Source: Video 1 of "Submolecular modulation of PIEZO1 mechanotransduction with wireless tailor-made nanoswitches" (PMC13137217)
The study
The authors make magnetic, molecularly imprinted polymer nanoparticles designed to recognise one of two extracellular parts of the mechanosensitive ion channel PIEZO1 (the Cap, or a blade loop called Loop 19-20), and test what pulling on them with magnets does to cultured cells.

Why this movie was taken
It is part of the live calcium test in human endothelial cells (EA.hy926) loaded with Fluo-4 (shown in cyan, brighter when intracellular calcium rises). The cells were incubated with nanoparticles, probably the Cap-targeted type; the caption does not say, and the Loop-targeted type is possible. Imaging is TIRF, which favours signal at or near the plasma membrane beside the glass. A magnetic tip is brought close to the cells without touching them, about 20 s into the original recording. The grey tool drawing with yellow marks probably indicates the tip; the paper does not explain it. Single panel, about 140 µm wide (0.27 µm per pixel). Originals were taken every 100 ms for 1 min; no clock is printed, and the movie's playback speed and any trimming are not stated.

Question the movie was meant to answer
Does Fluo-4 signal in the cells change when the magnetic tip is brought near, and if so in which cells, when and for how long?

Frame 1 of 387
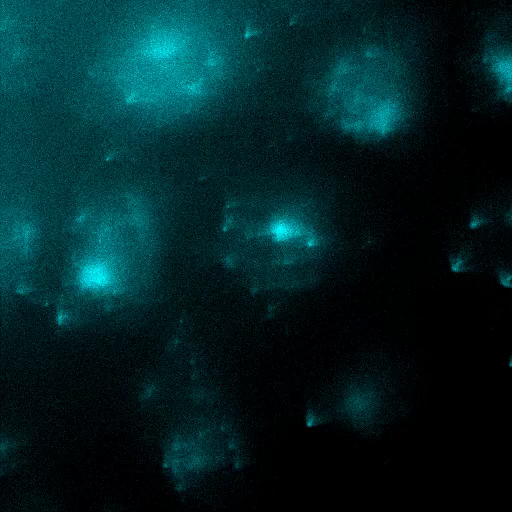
These endothelial cells keep cytosolic calcium near 100 nM, as is typical of resting cells, against a millimolar concentration outside, so opening even a few channels can produce a quick local rise. PIEZO1 is a trimer whose curved blades flatten as membrane tension increases, opening a central, calcium-permeable pore beneath the Cap. In vessels this lets endothelium sense blood flow. Here, nanoparticles probably gripping the Cap should let a magnet pull on the channel directly. Entering calcium would bind Fluo-4, and could be amplified by release from the endoplasmic reticulum before pumps clear it.

The cells appear to be at rest before the pull: no tip drawing is present, and several separate cells show only patchy Fluo-4 signal. Most have a dim, broad body, and some have a compact bright area that may be dye-rich cytoplasm or organelles near the nucleus. Small wedge-shaped spots at cell margins are probably edges held close to the glass, where TIRF excites dye best, rather than calcium entry sites. Fluo-4 is not ratiometric, and illumination or background seems stronger on one side of the field, so brightness differences between cells cannot be read as calcium differences. Each cell must be judged against its own baseline, and one frame cannot exclude spontaneous activity.

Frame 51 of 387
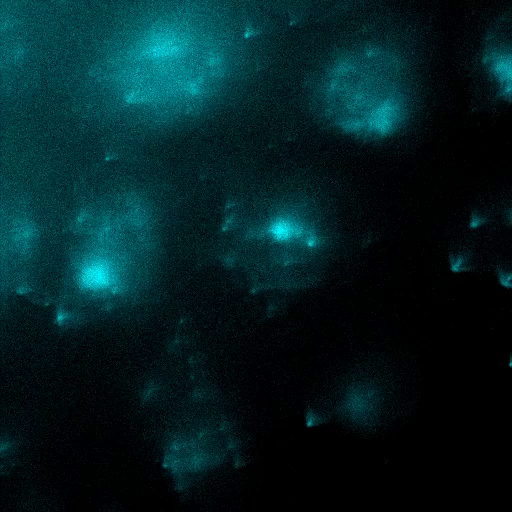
The endothelial cells stay at rest through this interval: none shows a Fluo-4 rise that stands out from frame-to-frame noise, and no tip drawing has appeared. Calcium leak through the plasma membrane and from the endoplasmic reticulum is probably balanced by pumps returning calcium to the store or out of the cell. Nanoparticles already bound, if present, are not producing a visible calcium response without the pull, although channel openings too small or brief to see remain possible.

The compact bright areas and marginal wedges keep their places and nearly their brightness. Brief local calcium release in other cells usually fades within a second, so this persistence favours dye-rich regions and edges close to the glass over active entry sites. A slight dimming of the haze on the brighter side, shared by cells and the space between them, is more likely bleaching or drifting illumination than falling calcium.

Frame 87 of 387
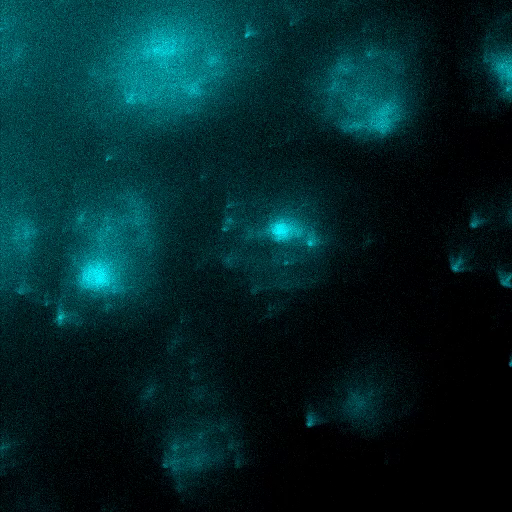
The endothelial cells remain at rest, with no tip drawing yet and no cell showing a Fluo-4 rise of its own. Even the faint, isolated cell, where a modest calcium rise should stand out against the dark surroundings, keeps the same dim centre and bright marginal wedge. Calcium entry and clearance therefore appear balanced across the field, and this longer quiet stretch gives a steadier baseline against which to judge the pull.

The haze drifts down slightly for most of the interval and lifts only in the last image, between cells as well as over them. A lift this sudden and shared is stray light or background, perhaps from something approaching the sample, rather than calcium entering cells; being so brief, it says nothing about whether the slow dimming is bleaching. The central cell's compact area also flares once, near frame 72, for a single image with a faint shared lift, then returns. Such flares therefore occur before any pull and need not be calcium. A later response would need to last and follow the outline of a particular cell.

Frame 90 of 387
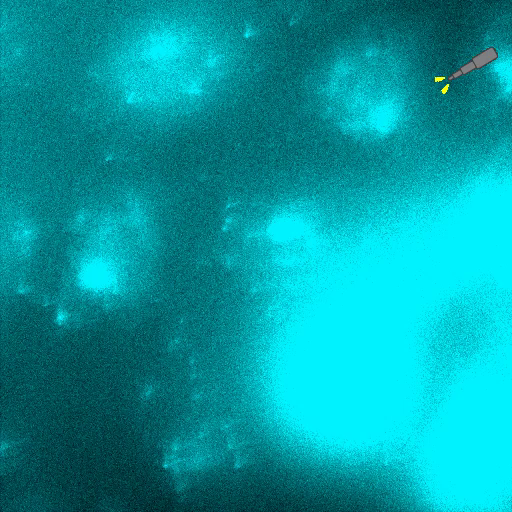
The endothelial cells cannot be shown to have responded yet, although the tip drawing has appeared and probably marks the start of the pull. Within three movie frames, a saturating glow covers the isolated faint cell, the neighbouring marginal wedges and the apparently cell-free space between them. Calcium entering through PIEZO1 would brighten Fluo-4 inside each cell's membrane, so light scattered or reflected by the arriving tip is a likelier source. The glow lies away from the drawing, which may therefore not show the tip's true position.

Any real calcium rise in the swamped cells would be hidden. Elsewhere, the central cell's compact bright area looks broader and the rounded cell nearest the drawing brighter, but the gaps between cells have lifted too. Added haze and clipping could explain both changes, though early channel opening remains possible. A cell-shaped rise that outlasts the haze would be better evidence of calcium entry.

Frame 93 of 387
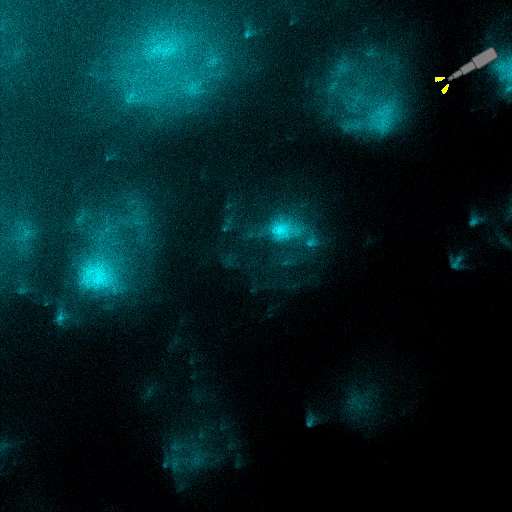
The endothelial cells come out of the flash without a Fluo-4 rise that clearly outlasts it, but the cell at the field's edge, close to the flash, has changed its hold on the glass. One of its marginal wedges and a small spot farther along the edge are gone, and a faint curved streak has appeared inside the cell. Losing contacts within one image suggests that the tip's arrival tugged, pushed or sheared this cell, through magnetic force, fluid movement or perhaps contact; the other cells keep their positions.

The saturating glow itself is gone in the next image: the isolated faint cell again shows a dim centre and bright wedge, and the space around it is dark. A large calcium load would normally take seconds to pump out, so this collapse, in cells and empty space together, strengthens the case for stray light. The central and rounded cells return to their earlier brightness, so added haze probably explains their apparent gain. A brief entry hidden by the glare remains possible, and a slower rise could still follow as entering calcium accumulates or triggers store release.

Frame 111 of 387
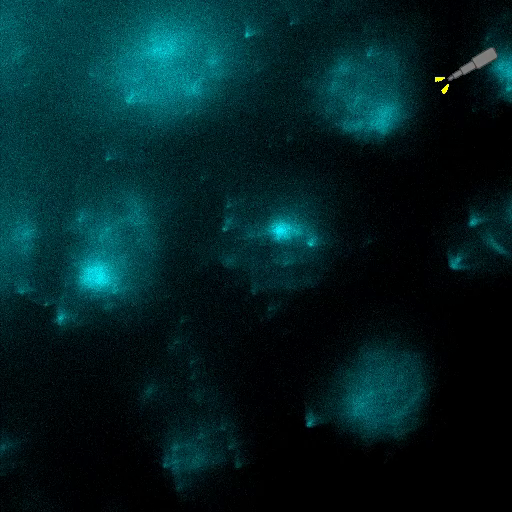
The isolated faint cell now shows the first convincing calcium rise after the tip drawing appeared. Its Fluo-4 signal strengthens first toward the margin opposite the bright wedge, on the side where the flash lay, fills the body within about six movie frames, and keeps climbing to more than three times its earlier displayed level. The space around it stays dark, so this is not a return of the flash.

Pulled PIEZO1 channels probably admit calcium, which spreads through the cytoplasm; the sustained climb suggests that entry, perhaps with store release, is outpacing the pumps. The flash was centred near here, so the true tip may be closest to this cell. The wedge brightens little, however, so the body settling into the TIRF field could contribute, and a spontaneous rise cannot be excluded.

The edge cell that lost a marginal contact at the flash responds almost together with it: its dim body fills with Fluo-4 signal and roughly doubles, while its curved streak strengthens. Two cells beside the flash rising at once point to a stimulus delivered there. The other cells hold near baseline, including the one closest to the drawing, so the response is still local.

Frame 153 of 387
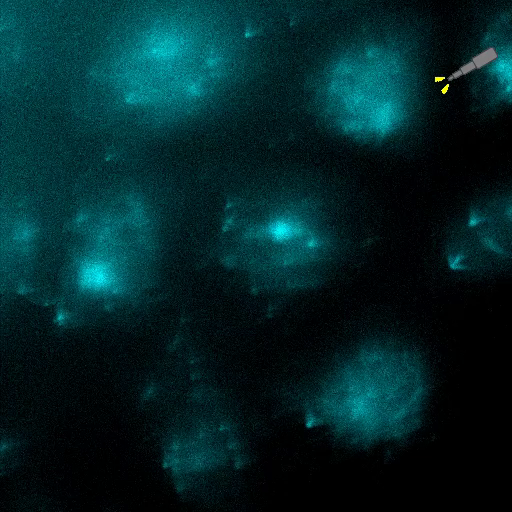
The calcium response spreads beyond the two cells beside the flash. The cell behind the drawing is next, brightening from about frames 117 to 126. Within a few images of one another, around frame 147, the rounded cell nearest the drawing, the central cell and, more faintly, the lower cell then begin to rise. In the central cell both the compact area and the dimmer body strengthen, so this is broader than a local flare. The gap beside the rounded cell stays dark, so stray light is unlikely there. These later starts could reflect weaker pull, slow store release or a messenger such as ATP from the first cells.

The isolated cell is still gaining calcium signal, though more slowly, and the signal extends toward the bright wedge, as calcium fills the thinner cytoplasm or the edge flattens onto the glass. The edge cell levels off. Such persistence need not mean repeated openings: native endothelial PIEZO1 often fails to inactivate and conducts for as long as force lasts [PMC7539531], although it does inactivate quickly in many overexpressing cell lines. Continued pull or store-operated entry could therefore hold calcium up against the pumps.

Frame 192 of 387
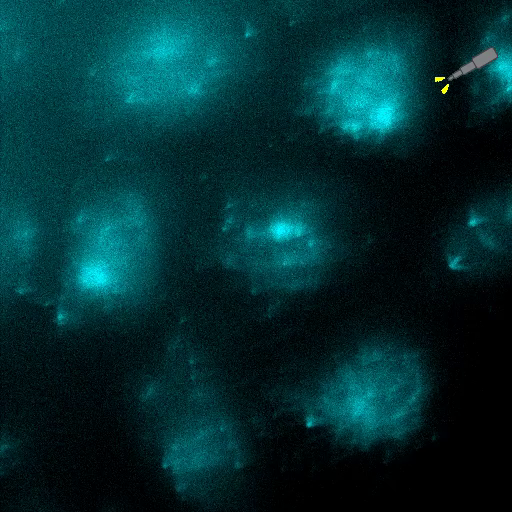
The rounded cell nearest the drawing now has a sustained calcium rise, supporting the response suspected earlier. Its Fluo-4 signal climbs gradually to about twice its resting level, while the gap toward the drawing stays dark. This slower build, compared with the isolated cell's jump, probably reflects weaker entry, fewer bound nanoparticles or gradual store release.

The lower cell responds clearly too, its body roughly doubling, and the central cell brightens through its upper body and compact area, with the upper body already levelling off by the end. The left cell with the bright compact area stays flat until about frame 183, then rises quickly in the last few images. The isolated cell gains only a little more, so calcium supply and removal are nearly balanced at a higher level.

Responses are therefore appearing later in cells farther from the flash: the isolated and edge cells first, then the cells at middle distances, now the left cell. That order fits a messenger such as ATP spreading from the first responders, or force falling with distance, although no wavefront is seen between cells. The last image carries a little extra shared haze, so part of its final brightening is not calcium.

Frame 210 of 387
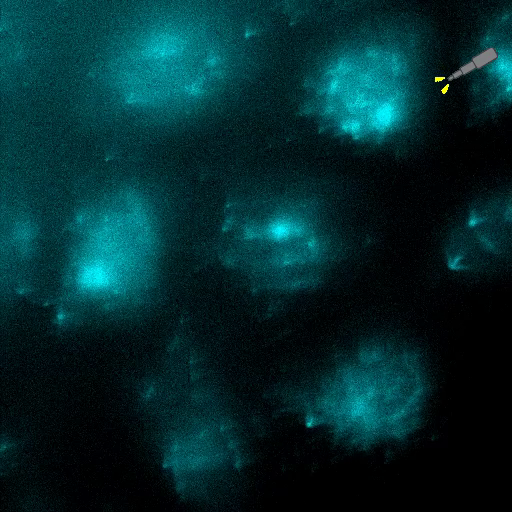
The left cell with the compact bright area now shows a clear calcium rise. Its Fluo-4 signal keeps building through the broad body, including the upper part, while the haze around it does not rise to match, so the gain belongs to this cell. Calcium supply is probably outpacing the pumps through slow entry or store release. A delayed response to the pull, ATP from a responding neighbour and spontaneous activity all remain possible. The compact area changes less, perhaps because it is near clipping.

The rounded cell nearest the drawing and the isolated cell hold their raised signals, so neither is clearing its calcium load. The central cell's bright area narrows from its brief, broad form at the start of the interval, which looks like focus or stray light, but it remains well above its resting level. Its response therefore persists beneath the flicker, although its upper body is already dimming. The lower cell also eases slightly from its peak. Clearance is thus beginning in some cells while the left cell is still rising.

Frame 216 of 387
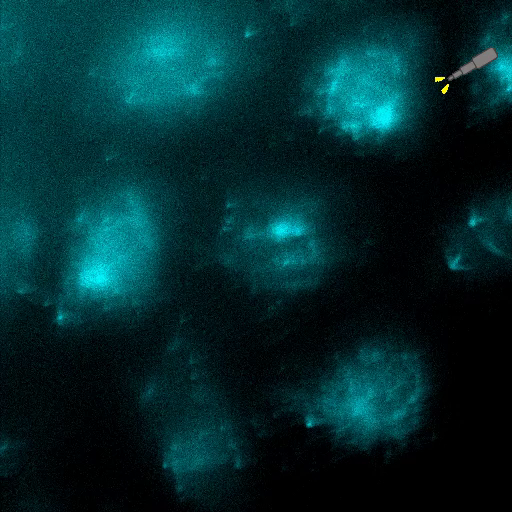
The endothelial cells show no new clear calcium rise. The rounded cell nearest the drawing, the left cell and the isolated cell all hold their raised Fluo-4 signal, so supply and pumping are probably close to balance in each, while the lower cell continues to ease down.

The central cell's compact area flares and widens for a single image, then largely returns. A brief store release through IP3 receptors would be local, but single puffs last only tens of milliseconds at half height [PMC9996433] and would not touch other cells. Here the haze lifts in the same image across cells and empty gaps alike, and the rounded cell loses fine detail. That coincidence favours a momentary change in focus or stray light, as in the similar flare before the pull. The flare should be kept apart from the central cell's slower response: with the flicker gone, its compact area and body are still brighter than at rest, though declining.

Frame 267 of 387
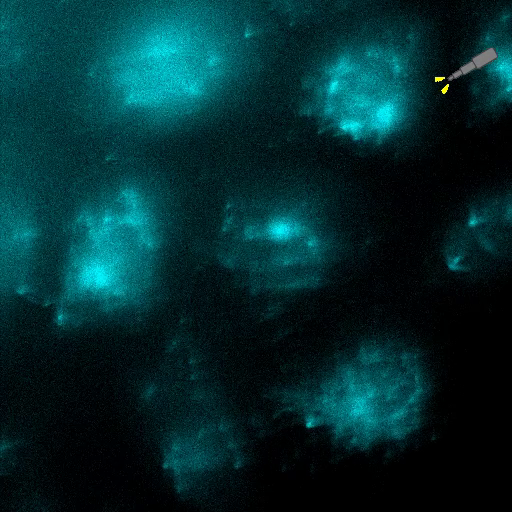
The upper-left cell now joins the late responders. It starts to brighten soon after frame 216, climbs quickly through the whole body and is near its peak by about frame 246, roughly double its resting level above the local haze. The soft halo around it is probably out-of-focus light from calcium-loaded cytoplasm above the glass. The cell at the left edge rises at about the same time or slightly earlier. These are the cells farthest from the flash and the last to respond, which strengthens the outward order seen so far. A spreading messenger such as ATP, acting through store release, explains such long delays better than direct PIEZO1 gating, although staggered gating remains possible and no front is visible between cells.

Elsewhere some cells are clearing calcium: the lower and central cells fade further, the edge cell steps down near frame 220, and the left cell dips slightly. The rounded cell's body dims little but becomes sharper at its margin, and the left cell's upper body turns patchier, so membrane contact with the glass is probably changing. The isolated cell still gains slowly.

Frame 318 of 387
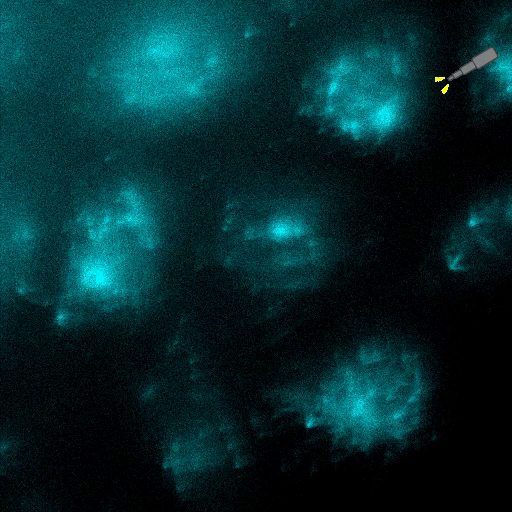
The endothelial cells recruit no clear new responder, and several are now clearing calcium. The upper-left cell loses about half of its rise, gradually and through its whole body, and the cell at the left edge fades with it. The left cell gives back part of its gain, most clearly in its upper body, and the lower cell falls most of the way to its resting level. Pumps are probably outpacing a waning store release in these cells. Bleaching is a weak explanation, because the isolated cell brightens slightly over the same interval.

The isolated cell therefore still has calcium supply matching or exceeding removal, perhaps through lingering PIEZO1 activity or store-operated channels, though its sharpening texture and fringe suggest that closer contact with the glass contributes. The rounded cell dims a little further while keeping most of its rise. The central cell's compact area briefly splits into two peaks and re-forms, probably through focus or organelle movement, while its slower response continues to fade. Recovery is thus well under way in some cells and absent in others.

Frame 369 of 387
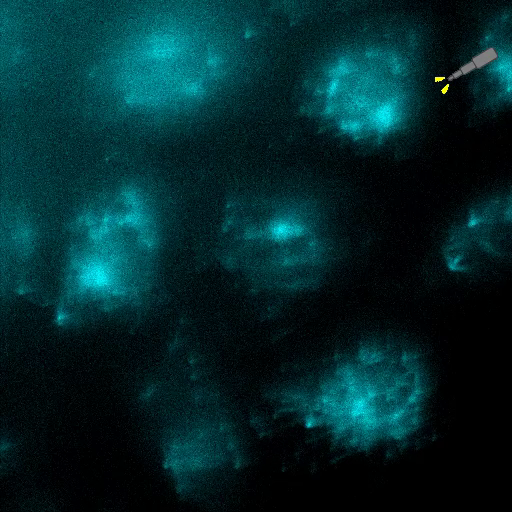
The upper-left cell has now cleared most of its calcium load: its Fluo-4 signal and halo fade to only slightly above the resting level. The cell at the left edge is back at its own resting level, and the left cell loses a little more of its rise. Calcium pumps have probably returned calcium to the store or out of these cells as store release and entry waned. Bleaching should dim every cell, yet the isolated cell gains slightly and the rounded cell holds, so bleaching is a weak explanation.

The lower cell, after sinking close to rest, begins a second rise near frame 345, through its body and upper part together. The gap beside it stays dark. Refilled stores releasing again would give such a rebound, as in calcium oscillations, and so could a renewed pull or another dose of ATP.

In the isolated and rounded cells, supply still appears to match removal. The tip drawing is still present, so lingering PIEZO1 activity could contribute, as could store-operated entry. The central cell's compact area widens briefly and narrows again, which again favours focus or organelle movement.

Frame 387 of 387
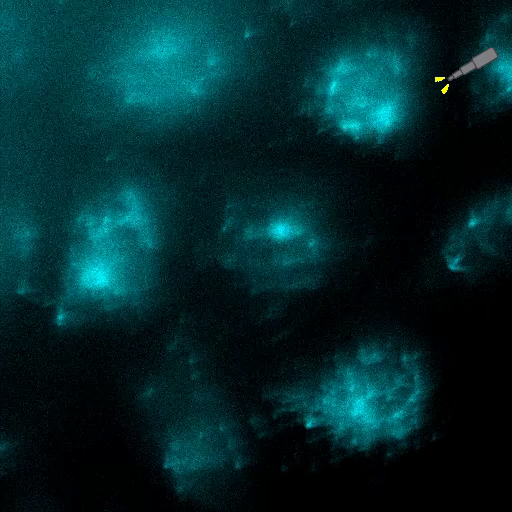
The endothelial cells end the movie in different states. The upper-left cell has returned to its resting level, so its response was a complete transient, and the left-edge cell stays at rest. The left cell keeps about half of its peak rise. The isolated and rounded cells remain bright, which suggests that calcium supply still matches pumping there and sets only a minimum duration. The lower cell's second rise continues to nearly its first height, so it can release or admit calcium again after clearing most of its first load.

The central cell's compact area flares and widens briefly, then returns to its earlier form within about six movie frames. The rounded cell's detail and the shared haze change in the same images, so a brief focus or illumination shift remains likelier than store release. Beneath this flicker, most of the central cell's slower response has faded.

Overall, Fluo-4 rises follow the tip drawing in every clearly followed cell, earliest beside the flash and latest far from it. This fits magnetic PIEZO1 activation near the tip, followed by store release and perhaps ATP signalling, but without a control neither PIEZO1 dependence nor spontaneous activity can be judged.

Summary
Endothelial cells keep cytosolic calcium low, so PIEZO1 opening can raise it; store release and later entry may prolong the rise, while pumps reverse it. Times are in movie frames because the conversion to seconds is uncertain; each image is held for three movie frames.

The cells were quiet to frame 87. The tip drawing and a one-image saturating flash, probably stray light, appeared at 90. By 93 the cell at the field's edge beside the flash had lost a marginal contact with the glass. It and the isolated cell then brightened almost together, from about 96 to 102. The cell behind the drawing followed at about 117 to 126, the rounded, central and lower cells near 147, the left cell near 186, and the left-edge and upper-left cells near 213 to 228. The isolated cell stayed high and the rounded cell kept most of its rise. The left and central cells partly recovered, the upper-left and left-edge cells recovered fully, and the lower cell nearly recovered before rising again from about 345.

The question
Yes: Fluo-4 signal changes after the tip drawing appears, in all nine cells that can be followed, at staggered times (compare 93, 111, 153, 192, 267). Duration differs: the upper-left cell's rise is complete within about 150 movie frames, while the isolated cell's outlasts the movie, so only its minimum is known. The glow at 90 and the one-image flares of the central cell's compact area (72, 141, 213, 252) should not be counted as calcium. The movie cannot establish cause: it has no particle-free, untargeted or PIEZO1-blocked control, the real tip position is uncertain, and TIRF signal also rises when membrane approaches the glass. In the paper's second movie, rises after the drawing are likewise delayed and staggered. In its third, two cells wax and wane slowly, one of them already fading before the drawing appears, so slow changes unrelated to the pull do occur in this assay. Which particle or control those movies show is not known here.

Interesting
1. Onset follows distance from the flash better than distance from the drawing. The cells beside the flash rise first and those about 100 µm away last. ATP spreading from the first responders, or force falling with distance, could do this; gap junctions are less likely if the cells are as separate as they look. I am fairly sure of the order, less so of its cause, with only nine cells in one movie. Apyrase, P2 receptor blockers and a known tip position would test it.

2. The edge cell loses a glass contact as the flash occurs (87, 93), just before its signal rises. The tip may have moved the cell or the fluid, so the stimulus may not be purely a pull on PIEZO1. I am sure of the loss, not of the cause. A non-magnetic tip moved the same way, and magnets without particles, would separate these.

3. The isolated cell's visible footprint more than doubles within two images (93, 99), too fast for spreading, so most of that is probably calcium or membrane settling onto the glass. Its texture and fringe then sharpen slowly to the end, which could be adhesion. Confidence is moderate; a calcium-insensitive membrane dye alongside would help. The lower cell's second rise (318, 369, 387) suggests stores can refill and fire again, which calcium-free medium or store depletion would test.

